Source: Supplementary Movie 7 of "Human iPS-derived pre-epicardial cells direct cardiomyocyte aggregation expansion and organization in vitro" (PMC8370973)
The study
The authors derive pre-epicardial cells (PECs) and cardiomyocytes (CMs) from human induced pluripotent stem cells (BJ-RiPS line) and grow them together, in flat culture and as 3D spheres, to test how the two cell types affect each other.

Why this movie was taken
It belongs to the 3D part. PEC-spheres and CM-spheres, first made separately in spinner flasks, were placed together in a non-adherent well to make PEC-CM aggregates. The movie is a single greyscale view. From the text it appears to show the calcium dye Fluo-3 AM (brighter when intracellular calcium rises), but no label in the frames confirms this. No electrical pacing is described for this movie. Nothing in the frames marks which regions are PECs or CMs. The methods give 10 days in culture for calcium assessment; the exact age here is not stated. Scale, frame interval and playback speed are not given.

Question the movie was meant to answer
Do brightness (calcium) and tissue position change over time in the aggregates, where, and how do any changes in different regions relate to each other?

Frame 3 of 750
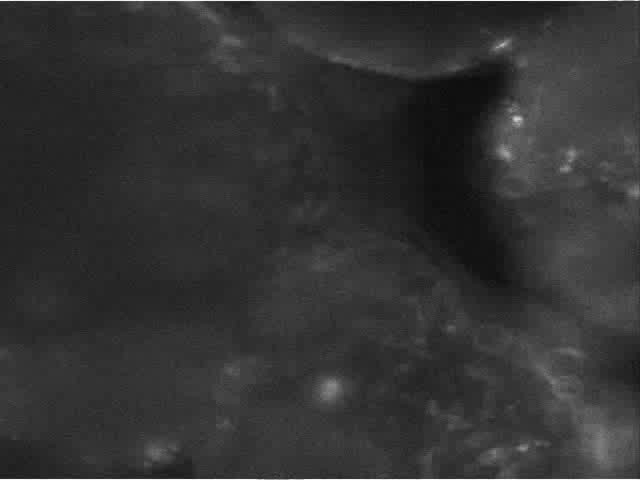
Several rounded tissue bodies, grown from human iPSCs as separate cardiomyocyte or pre-epicardial spheres, lie pressed together here and appear to be joining into one aggregate. A broad mass fills most of the view, and a second body flanks it. A third has a smooth, curved margin, and the three enclose a cell-free gap that narrows to where the broad mass and its neighbour meet. Contact or overlap there does not prove that their cells are coupled, and nothing identifies which body holds which cell type.

iPSC-derived cardiomyocytes are known to fire spontaneously: each action potential admits calcium through L-type channels, triggers further release from the sarcoplasmic reticulum and drives contraction, before SERCA and sodium-calcium exchange clear it. Gap junctions pass excitation between cells. Pre-epicardial cells are not expected to beat themselves, but may influence cardiomyocytes through secreted signals and contact.

Without pacing, any rhythm must arise within the tissue, so the test is whether the bodies flash and move together, in sequence or independently. If this is Fluo-3, the generally dim tissue fits resting calcium between beats, though one frame cannot establish that. The few compact bright spots are probably rounded, dying or heavily dye-loaded cells rather than active ones.

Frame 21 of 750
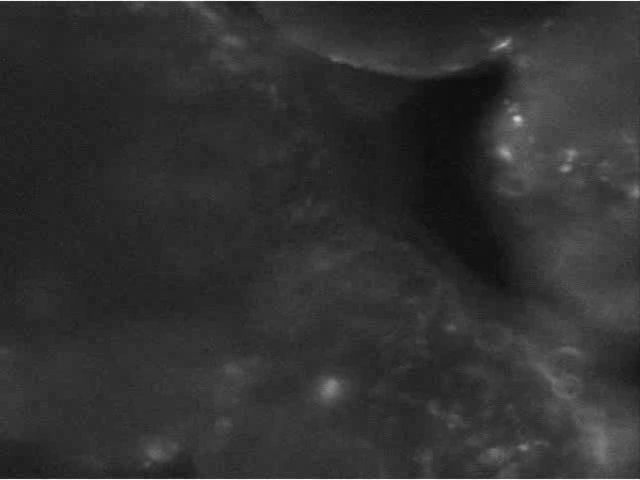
The aggregate stays quiet over this interval: no body shows a calcium rise, and none visibly shortens or pulls on its neighbours. The margins around the cell-free gap hold their positions, as do the compact bright spots in the flanking body, so there is no sign of a beat even where a small displacement would be easy to see. The broad mass dims smoothly by about 5%, while the flanking body across the gap loses only about 1%, so general bleaching does not explain it; this may be the last of the calcium being cleared after a beat that ended before the recording.

If the dye is Fluo-3, this fits cardiomyocytes in diastole, with SERCA and sodium-calcium exchange keeping cytosolic calcium low until a spontaneous depolarisation reaches threshold. Non-beating pre-epicardial tissue would look much the same, so quiescence does not identify either cell type. The bright spots hold steady too, which modestly supports their being dying or heavily loaded cells. With the frame interval unknown, this pause cannot be turned into a beat rate, but it gives a baseline for judging later changes.

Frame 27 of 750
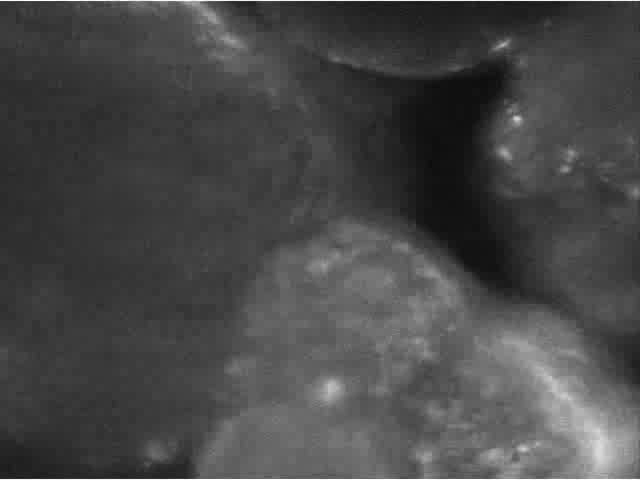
The first clear beat-like activation starts in the lower tissue and then appears in its larger neighbour, strongly supporting a calcium-sensitive signal. By frame 23 the lower lobes brighten almost together, and they climb further and stay high. The large body stays dim through frame 24, then by frame 27 brightens more weakly, including along its distant rim. That delay and reach argue against a lamp change or scattered light. The bodies across the gap show no comparable rise.

This corrects my earlier notes: the "broad mass" is at least two bodies, separated here by their different timing.

The lower lobes probably contain coupled cardiomyocytes, where a spontaneous action potential triggers calcium-induced calcium release. Delayed conduction across the contact could then have excited the large body, but one sequence cannot exclude independent pacemakers firing close together. The silent bodies may be pre-epicardial, or cardiomyocytes that are uncoupled or between beats. Bright spots and margins barely move, so contraction is not yet evident.

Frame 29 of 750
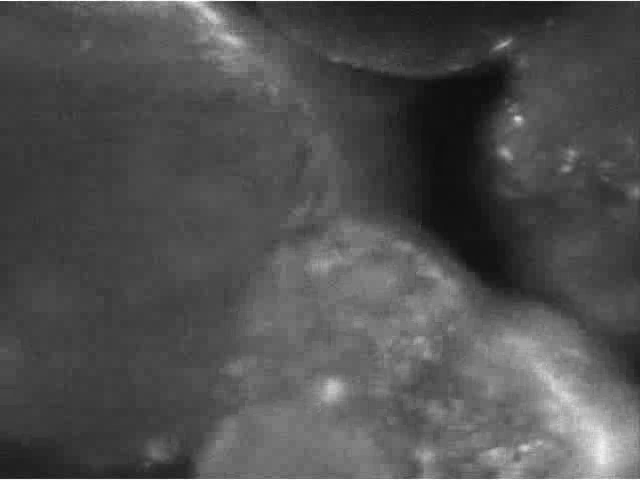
The large body is now in the main rise of its own calcium transient, while the lower lobes that fired first have made over four-fifths of theirs. Its interior and distant rim brighten together, each having gained more than half its rise by frame 29, with no front visibly crossing it from the contact. Its cells are therefore activated nearly synchronously at this frame rate, as expected if gap junctions spread the action potential quickly and each cardiomyocyte then releases calcium from its sarcoplasmic reticulum. This makes the large body probably cardiomyocyte-rich, and its lag behind the lower lobes fits slow conduction across the contact, though an independent pacemaker remains possible.

The bodies across the gap gain only a few percent, which again argues against a change in illumination.

The lower lobes are starting to contract: their compact bright spot shifts away from the large body while the spots across the gap hold still. The shift is under a tenth of the spot's width and starts about five frames after the lobes' calcium began to rise. That order is known from iPSC-derived cardiomyocytes, where contraction begins only after the calcium transient has started (PMC5754453).

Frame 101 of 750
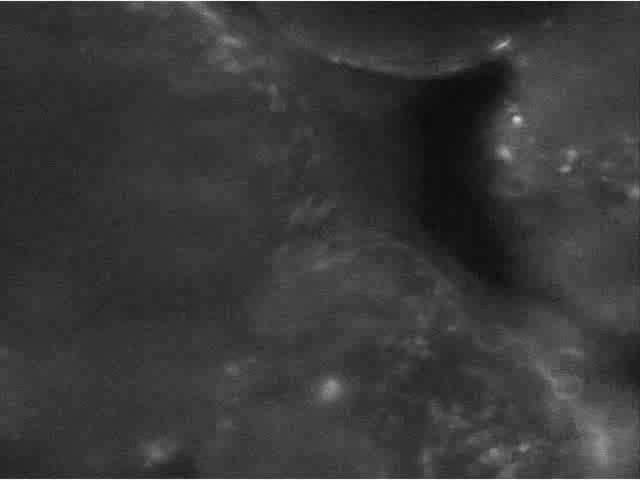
The active tissue contracts and relaxes once while its calcium peaks and begins to clear. Both the lower lobes and the large body are brightest near frame 37, then dim smoothly. Shortening follows calcium: the lobes' bright spot, granular cells and ring-shaped surface cells slide away from the large body, farthest near frame 42, by about a sixth of the spot's width. The large body's rim moves the same way by less than half as much, so it may be shortening or only dragged. Spots across the gap stay still, so this is not stage drift.

Most of the lobes have moved back by about frame 66, when nearly half of their calcium signal remains; about a fifth is left at frame 101. Such a longer calcium tail is known from iPSC-derived cardiomyocytes (PMC5754453). It probably reflects gradual removal by SERCA and sodium-calcium exchange, dye buffering, and myofilaments that let go once calcium falls below the level they need.

The lobes reach half-recovery about ten frames before the large body's interior. That exceeds the onset lag, so the large body probably also clears calcium more slowly.

The bodies across the gap rise and fall by only about a tenth, which fits light scattered from the active tissue better than a beat of their own.

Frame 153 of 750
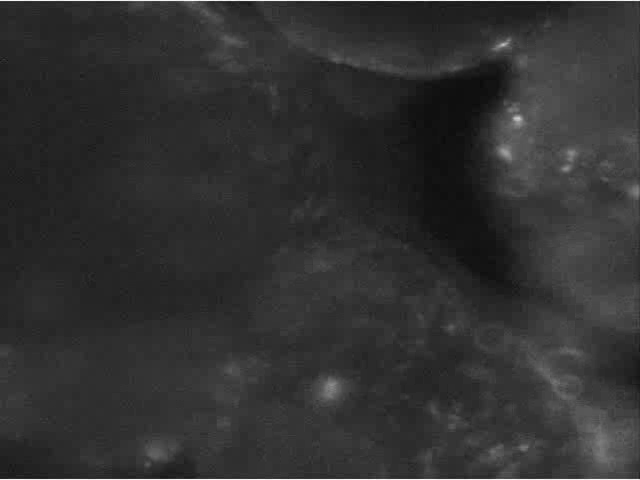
The large body and lower lobes keep clearing calcium long after they have mechanically relaxed. Both dim smoothly through frames 110, 127 and 136 to frame 153, and the large body's interior is now almost featureless. The rise took about fifteen frames but the fall has lasted over a hundred, as expected if SERCA and sodium-calcium exchange remove calcium gradually while the dye buffers it. Immature calcium handling could also lengthen the tail: iPSC-derived cardiomyocytes have substantially slower calcium signals than adult cells (PMC5808345).

The two regions fade together with no new rise in either. A second transient this slow would be hard to miss, so the spontaneous rhythm is probably slow relative to this interval. The bodies across the gap change far less, so bleaching or lamp drift could explain only a small part of the decline. Margins and bright spots stay in their resting places, so no new contraction begins while calcium falls toward its diastolic level.

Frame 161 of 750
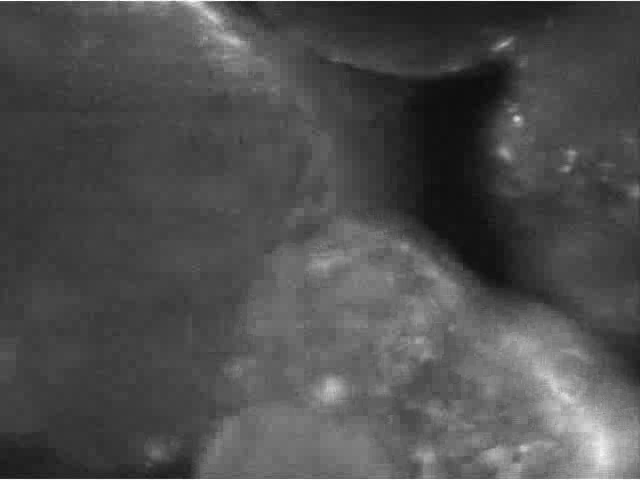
The same tissue fires a second, unpaced beat in the same order. The lower lobes have risen steeply by frame 156 while the large body is still at its low level; by frame 160 the large body has risen too, along its distant rim as well as inside. Roughly 132 frames separate the two onsets, so calcium clearance occupied most of that cycle.

The repeated order, with a similar lag of about four frames, makes independent pacemakers less likely. A pacemaker in or near the lower lobes is probably driving the large body through a slow junction, perhaps because few gap junctions bridge the contact, though a shared source out of view could do the same.

The lower lobes rise together, including the smooth, rounded one beside the granular tissue, suggesting tight coupling. The bodies across the gap show only a slight brightening, so they are probably uncoupled or non-excitable. By frame 161 the lobes' bright spot and a ring-shaped surface cell are just starting to shift away from the large body, the expected beginning of contraction a few frames after calcium.

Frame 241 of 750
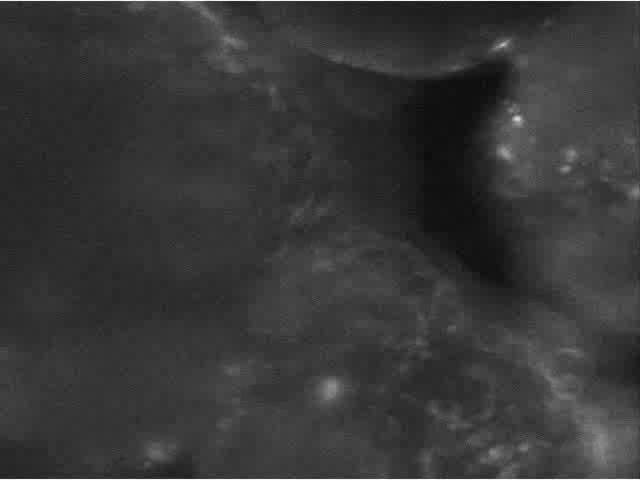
The active tissue completes its second calcium rise, contracts, and then spends most of this interval clearing calcium, repeating the first beat's course. Lower lobes and large body are brightest near frame 170. By frame 188 the lobes have clearly dimmed while the large body stays closer to its peak, so it again lags in recovery as well as onset, consistent with its being driven second. Both then fade smoothly, probably as SERCA and sodium-calcium exchange slowly remove calcium, with dye buffering adding to the tail.

The lobes shorten again in the same direction and by the same amount, farthest near frames 171 to 174, just after peak calcium. They are mostly back by about frame 200, well before calcium has cleared.

The smooth, rounded lobe loses nearly all its contrast with the granular tissue beside it, so much of its brightness came from the transient, making it probably cardiomyocyte-rich too. The compact bright spot nearby persists, as expected of a heavily loaded or dying cell, and rides passively on the moving tissue.

The bodies across the gap neither move nor show more than a faint matching fall. No third beat has begun by frame 241; a regular rhythm would place it near frame 285.

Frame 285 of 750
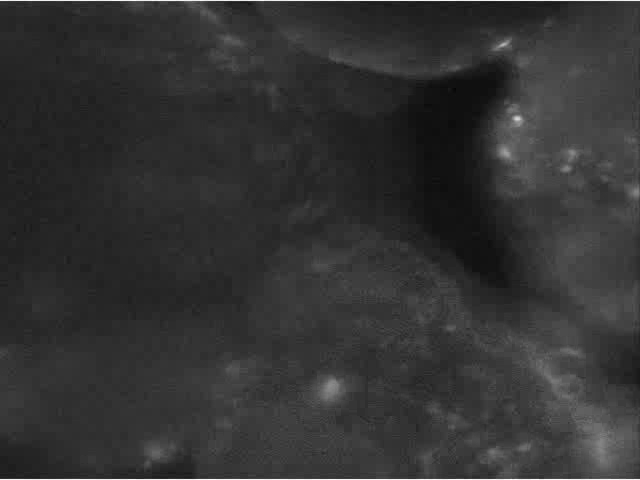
The active tissue finishes recovering from its second beat, and the lower lobes are probably just starting a third. Through frame 278 the large body and lower lobes dim slowly and without interruption. The fall is shallow by now, as expected when SERCA and sodium-calcium exchange have cleared most of the calcium and the tissue nears its diastolic level.

At frame 285 the lower lobes turn slightly brighter and more evenly lit, up to the edge facing the gap, while the large body stays at its low level. The rise is small and comes with a fine grain that may be compression, so the next frames must confirm it. Its place and timing still fit the earlier order: onsets near frames 22, 154 and 285 would be 131 to 132 frames apart, a steady rhythm suggesting one dominant pacemaker in or near the lower lobes.

The bodies across the gap do not change clearly. Bright spots and margins sit at their resting positions, as expected because shortening lags the calcium rise by several frames.

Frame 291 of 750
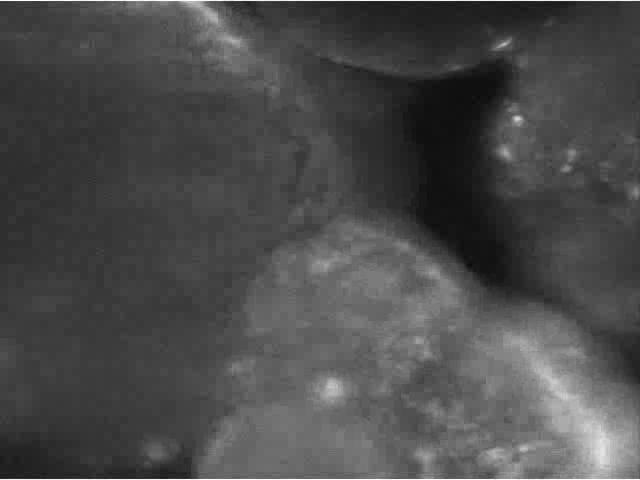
The active tissue fires its third unpaced beat, confirming that the faint brightening at frame 285 was the start of an upstroke. The lower lobes, including the smooth rounded one, make nearly half their rise by frame 287 and about three-quarters by frame 291. The large body is still near its resting level at frame 288, then brightens by frame 291, with the largest gain along its distant rim.

Three beats in the same order, about 131 frames apart and each with a lag of about four frames, strongly favour one-to-one driving of the large body by the lower lobes or a source they share. Most of the delay probably arises at the contact, where current from a few coupled cells must charge a much larger mass of membrane before it reaches threshold. A layer of non-muscle cells there could add to it: elsewhere, fused cardiomyocyte spheroids conduct with minimal delay, but a fibroblast spheroid between them delays the impulse markedly (PMC5929561). Once there, the large body rises broadly, with no resolved front.

The bodies across the gap again fail to follow clearly. The lobes' bright spot begins to shift away from the large body by frame 291, so contraction is just starting as calcium nears its peak.

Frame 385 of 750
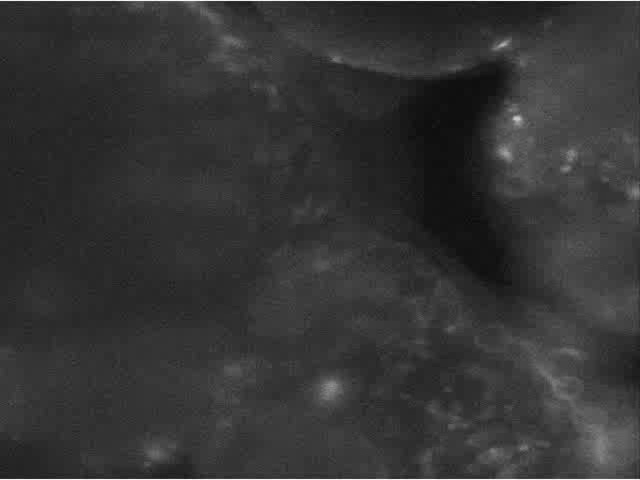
The active tissue finishes its third calcium rise, contracts and relaxes, and spends the rest of the interval clearing calcium. Lower lobes and large body are both brightest near frame 301. By frame 322 the lobes have dimmed clearly while the large body stays closer to its peak, repeating its lag in recovery. Both then fade smoothly, probably as SERCA and sodium-calcium exchange outpace remaining calcium entry and release.

The lobes' cells slide away from the large body again, farthest near frames 304 to 310, and most of the tissue is back by about frame 325 to 335, with a large share of the calcium signal still to fall. The mechanical pulse is thus shorter than the calcium pulse.

The large body's distant rim stands out through frame 301 because it gains most, but its side nearest the lobes had made the same fraction of its rise at frame 291. The rim therefore does not lead, and entry of excitation at the visible contact remains possible.

As the lobes fade, small ring-shaped outlines persist along their margin, probably surface cells with little part in the transient; their type is unknown. The bodies across the gap stay still and fade only slightly. A regular fourth beat would fall near frame 416.

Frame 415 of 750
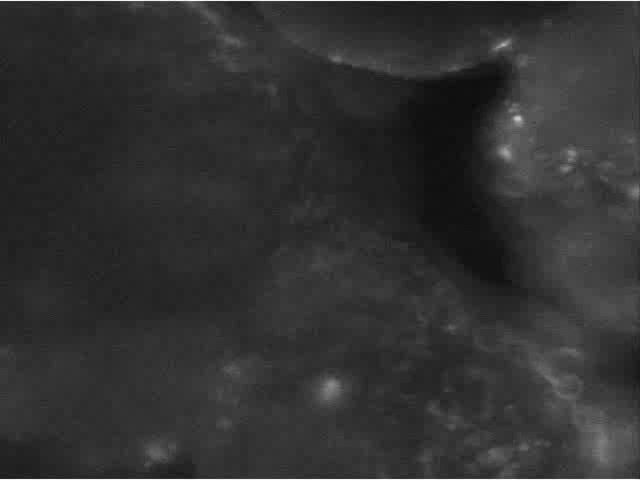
The active tissue spends this interval near its diastolic calcium level, and its fourth beat has not clearly begun. The large body and lower lobes fade only slightly further, and at frame 415 neither shows the even brightening that opened the third beat. SERCA and sodium-calcium exchange have probably removed most of the released calcium, while the pacemaker cells drift toward threshold. The predicted onset near frame 416 was approximate, so a rise within the next several frames would still fit a regular rhythm.

The bodies across the gap hold nearly level, dimming by about 1%, with no calcium rise of their own. They look more conspicuous now only because the active tissue beside them has darkened. Bright spots and margins on both sides of the gap stay in place, so the lobes are mechanically at rest as well as low in calcium.

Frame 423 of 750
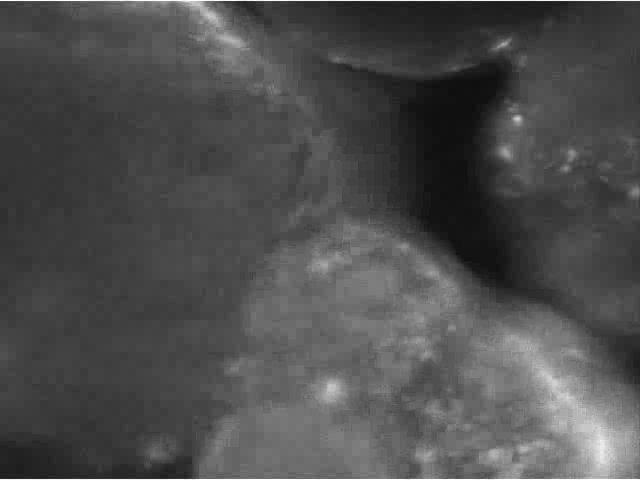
The active tissue fires its fourth unpaced beat, almost exactly when a regular rhythm predicted. The lower lobes brighten together at frame 416, have made more than half their rise by frame 420 and about four-fifths by frame 423. Onsets near frames 22, 154, 285 and 416 are 131 to 132 frames apart, so one stable pacemaker probably sets the pace, its cells depolarising to threshold at a fixed rate.

The large body stays at its resting level through frame 419, begins to rise at frame 420 and is clearly brighter by frame 423, again with the largest gain along its distant rim. This fourth repeat of the lag strengthens one-to-one coupling or a shared source, but the route between the two remains unknown.

A patch of granular tissue within the lobes stays dimmer than its surroundings, perhaps because it holds fewer cardiomyocytes or less dye. The body across the gap gains only a few percent and does not move. In the lobes, the bright spot and granular cells have begun to shift away from the large body by frame 423, several frames after calcium started to rise, so contraction is under way.

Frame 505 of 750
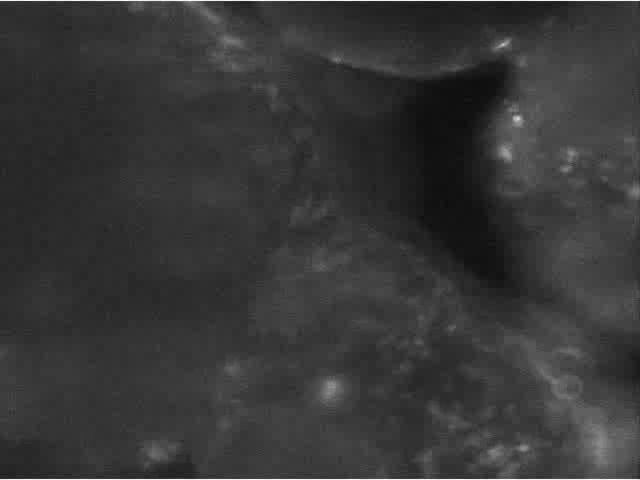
The active tissue completes its fourth calcium rise, contracts, and then clears the calcium, repeating the earlier cycles without obvious weakening. Lower lobes and large body are both brightest near frame 432, to within about 1% of the earlier peaks. By frame 450 the lobes have dimmed clearly while the large body has lost less, so it again lags in recovery, as expected if it is activated second. Both then fade smoothly to frame 505, probably as SERCA and sodium-calcium exchange restore low diastolic calcium for the next release.

The lobes' bright spot, granular cells and ring-shaped surface cells slide away from the large body together, farthest near frames 432 to 439, and are mostly back between frames 454 and 467, when a third to a half of the lobes' calcium signal remains.

The smooth rounded lobe almost merges with its neighbours again, and a ring-shaped surface cell reappears at the lobes' margin as the tissue around it dims. Its return in the same phase as before supports a cell that takes little part in the transient, uncovered by fading glow and carried by the tissue beneath.

The bodies across the gap stay still and share the decline only faintly. A regular fifth beat would start near frame 547.

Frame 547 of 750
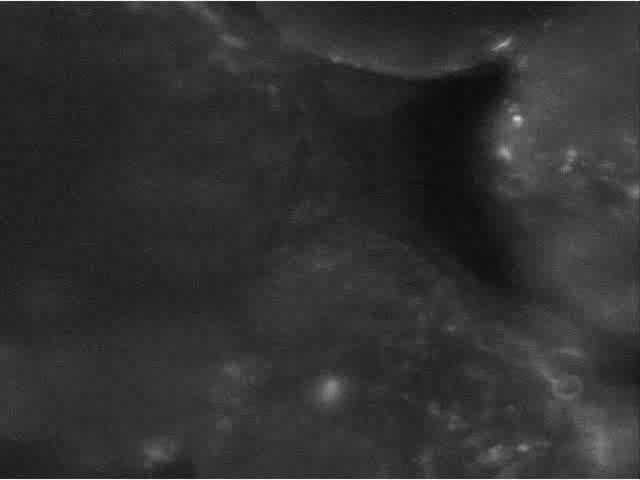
The active tissue spends this interval in late recovery, and its fifth beat has not visibly begun. The large body and lower lobes keep dimming slowly to frame 547, with no renewed rise in either, so SERCA and sodium-calcium exchange are probably removing the last of the released calcium while the pacemaker cells approach threshold. The fourth beat was equally unannounced one frame before its upstroke, and frame 547 was only an estimate, so a rise within a few frames would still fit a regular rhythm.

Much of the granular texture within the lobes fades too, while the compact bright spot beside it persists. Some granular cells therefore probably share the transient, though fading scattered light could contribute.

The bodies across the gap lose only about 1% as the active tissue dims much more, which again argues against general bleaching and shows no calcium cycle of their own. Margins and bright spots stay in place, so the tissue remains mechanically relaxed until the next release.

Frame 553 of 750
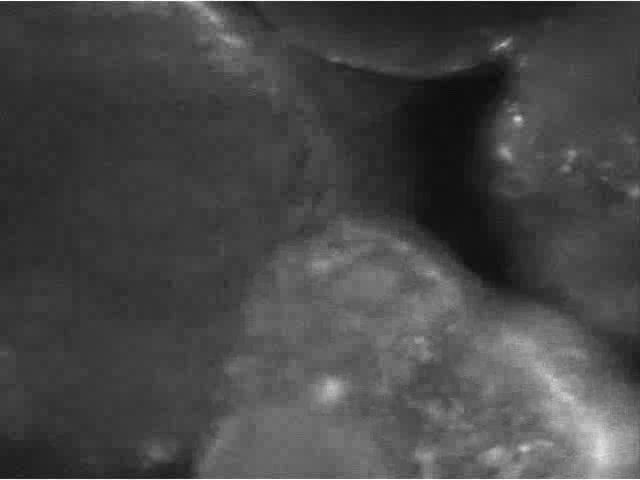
The active tissue fires its fifth unpaced beat, with the lower lobes rising together at frame 548, 132 frames after the previous onset. So steady an interval supports one dominant pacemaker, probably in or near these lobes. The lobes make over a third of their rise by frame 549 and about 70% by frame 553, as expected of self-amplifying calcium release from the sarcoplasmic reticulum, with the whole rise spread over several frames.

The large body stays at rest through frame 551, then brightens at frame 552, repeating the lag of about four frames and supporting one-to-one driving. Its distant rim, interior and the margin running down to the lobes rise almost together; by frame 553 the rim and the side near the lobes are only slightly ahead of the deep interior, so no front is resolved and the entry site is unresolved.

The granular patch again stays dimmer than its surroundings, and glow hides the ring-shaped surface cell. The bodies across the gap do not clearly follow. The lobes' bright spot has barely started to shift, as expected this early, since shortening lags calcium by several frames.

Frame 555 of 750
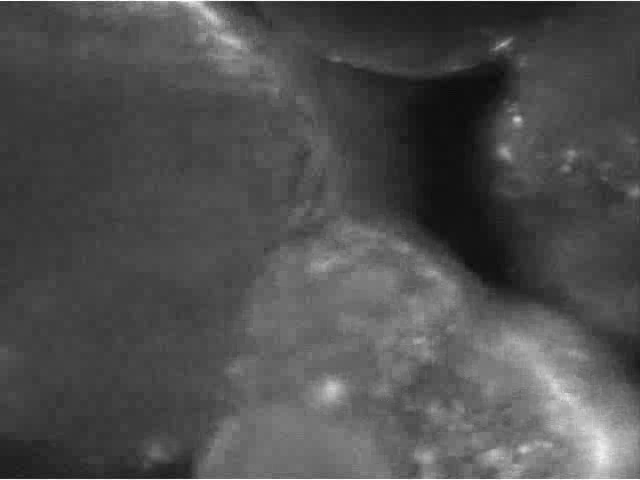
The large body is now in the main rise of its fifth calcium transient, two to three frames behind its first brightening, while the lower lobes that fired first have made over four-fifths of theirs. Its interior brightens broadly, and the gain is greatest in the distant rim and the tissue just inside it. That probably reflects cardiomyocytes there releasing sarcoplasmic reticulum calcium together, although more dye or better focus at the rim would give the same pattern, and compression makes the sharp inner limit of this zone unreliable.

Beside the lobes, the large body's margin also brightens and shows curved, elongated outlines, probably flattened surface cells. Whether they fire or are lit by neighbours is unclear, so they do not reveal the route of excitation. The dim veil bordering the gap brightens too, in step with the large body, probably from scattered light.

The lobes are beginning to contract: their bright spot and granular cells shift slightly away from the large body. The body across the gap barely brightens and its bright spots hold position, so it again fails to follow.

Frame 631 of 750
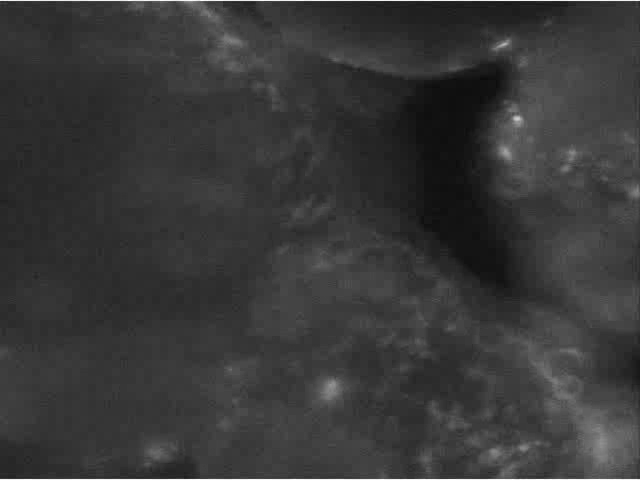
The active tissue completes its fifth calcium rise, contracts and relaxes, and then spends most of the interval clearing calcium, with no new rise by frame 631. Lower lobes and large body are both brightest near frame 563. By frame 580 the lobes, including the smooth rounded one, have dimmed clearly while the large body has lost less, so recovery again follows activation order. The decline is quickest soon after the peak and shallower after frame 606, as expected if SERCA and sodium-calcium exchange slow as cytosolic calcium falls, with dye buffering adding to the tail.

The lobes shorten away from the large body, farthest near frames 561 to 570, and are mostly back between frames 585 and 597, again well ahead of calcium recovery.

The bright crest along the lobes' outer edge loses much of its signal, so cells in or beneath it probably share the transient. The ring-shaped surface cell beside it reappears as that glow fades. The veil bordering the gap dims too, still fitting scattered light, though a thin active cell layer is possible.

The bodies across the gap stay still and fade only faintly. A regular sixth beat would start near frame 680.

